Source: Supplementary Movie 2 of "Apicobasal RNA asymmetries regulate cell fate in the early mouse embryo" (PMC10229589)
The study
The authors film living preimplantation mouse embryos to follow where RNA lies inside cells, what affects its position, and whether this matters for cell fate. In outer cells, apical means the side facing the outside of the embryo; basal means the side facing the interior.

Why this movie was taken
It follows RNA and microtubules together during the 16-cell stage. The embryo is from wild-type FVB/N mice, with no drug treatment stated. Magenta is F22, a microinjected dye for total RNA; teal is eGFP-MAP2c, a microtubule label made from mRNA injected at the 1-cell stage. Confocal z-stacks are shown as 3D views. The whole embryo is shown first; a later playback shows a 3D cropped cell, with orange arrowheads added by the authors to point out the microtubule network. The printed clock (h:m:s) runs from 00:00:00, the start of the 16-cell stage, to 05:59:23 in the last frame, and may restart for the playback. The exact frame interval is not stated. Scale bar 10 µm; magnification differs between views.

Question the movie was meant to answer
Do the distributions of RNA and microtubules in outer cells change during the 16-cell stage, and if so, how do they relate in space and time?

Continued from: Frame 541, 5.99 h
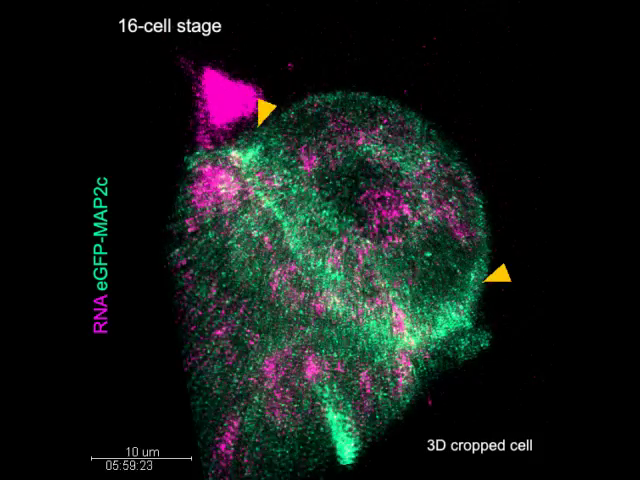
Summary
The outer cells of this embryo rebuild their microtubules after division mainly on their basal and lateral sides, and RNA becomes basal early, before that network thickens. At 0:00 on the printed clock, microtubules are concentrated in bridges between sister cells, while RNA lies in scattered clumps. By about 0:50, the protruding cell opposite the stained body has largely cleared its apical RNA. From about 2 h, MAP2c forms bands along cell contacts. After about 4:45, RNA in that cell becomes more diffuse and less basal; a broad RNA patch that forms in another outer cell is MAP2c-poor and probably nuclear.

In the cropped cell, the basal-to-apical RNA ratio is about 2 at 0:00, 3 by 0:41, and peaks near 4 at 2:34. It stays above 3 to about 3:25, then falls to 1.6 by 5:59 as apical RNA reappears and basal RNA disperses. MAP2c dims across the cell to about 1:12 and recovers everywhere; its basal band broadens from roughly 3.5–4 to 5 µm after about 2:45 and stays dominant. Transport or retention of RNA-bearing organelles on microtubules could explain the overlap, as could crowding in shared basal cytoplasm.

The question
Partly. Both distributions change, but not in step. Microtubules go from bridges and haze to a basolateral network (whole embryo, 0:00 versus 6:30). RNA becomes basal first, within about an hour, when MAP2c is near its faintest, and overlaps the basal band most closely around 3:56. Later the two separate: MAP2c in the cropped cell rises from about 1.7 to 2.3–2.7 times higher basally than apically, while RNA loses much of its bias. The arrowheads, which the authors use for an expanding denser apical network, spread from nearly touching to almost the whole free surface, but MAP2c between them does not become denser in this view. The movie therefore supports spatial association for several hours, and weakens the idea that the basal network's visible growth starts the RNA bias. Neighbour overlap, rotation, signal changes across the whole embryo and the lack of perturbation limit causal claims.

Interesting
1. At least two bridges between sister cells persist to 6:30, and one aligns into nearly a single rod. Late abscission could keep sisters coordinated or sustain microtubule growth. Persistence is fairly certain; function is a guess. Cutting bridges by laser and tracking EB3 comets and RNA would test it.

2. RNA dye fills part of a MAP2c-poor oval bounded by a MAP2c rim, as a compact spot at about 2:14–2:24 and again from 4:47. This may be nuclear or nucleolar RNA, which would confound apical–basal measurements. Confidence is moderate, because the RNA sits at the oval's edge at the end. A histone or fibrillarin marker with nuclear masking would settle it.

3. RNA becomes basal in two protruding cells before basal MAP2c thickens. Part of the bias may be inherited through division or set by sparse tracks, with microtubules retaining RNA later. Confidence in the order is moderate; confidence in inheritance is low, since some patches belong to the neighbour. Membrane labelling, filming from the 8-cell division and photoconverting tagged RNA could separate inheritance from transport; depolymerising microtubules in the first hour versus after 2 h could separate tracks from retention.

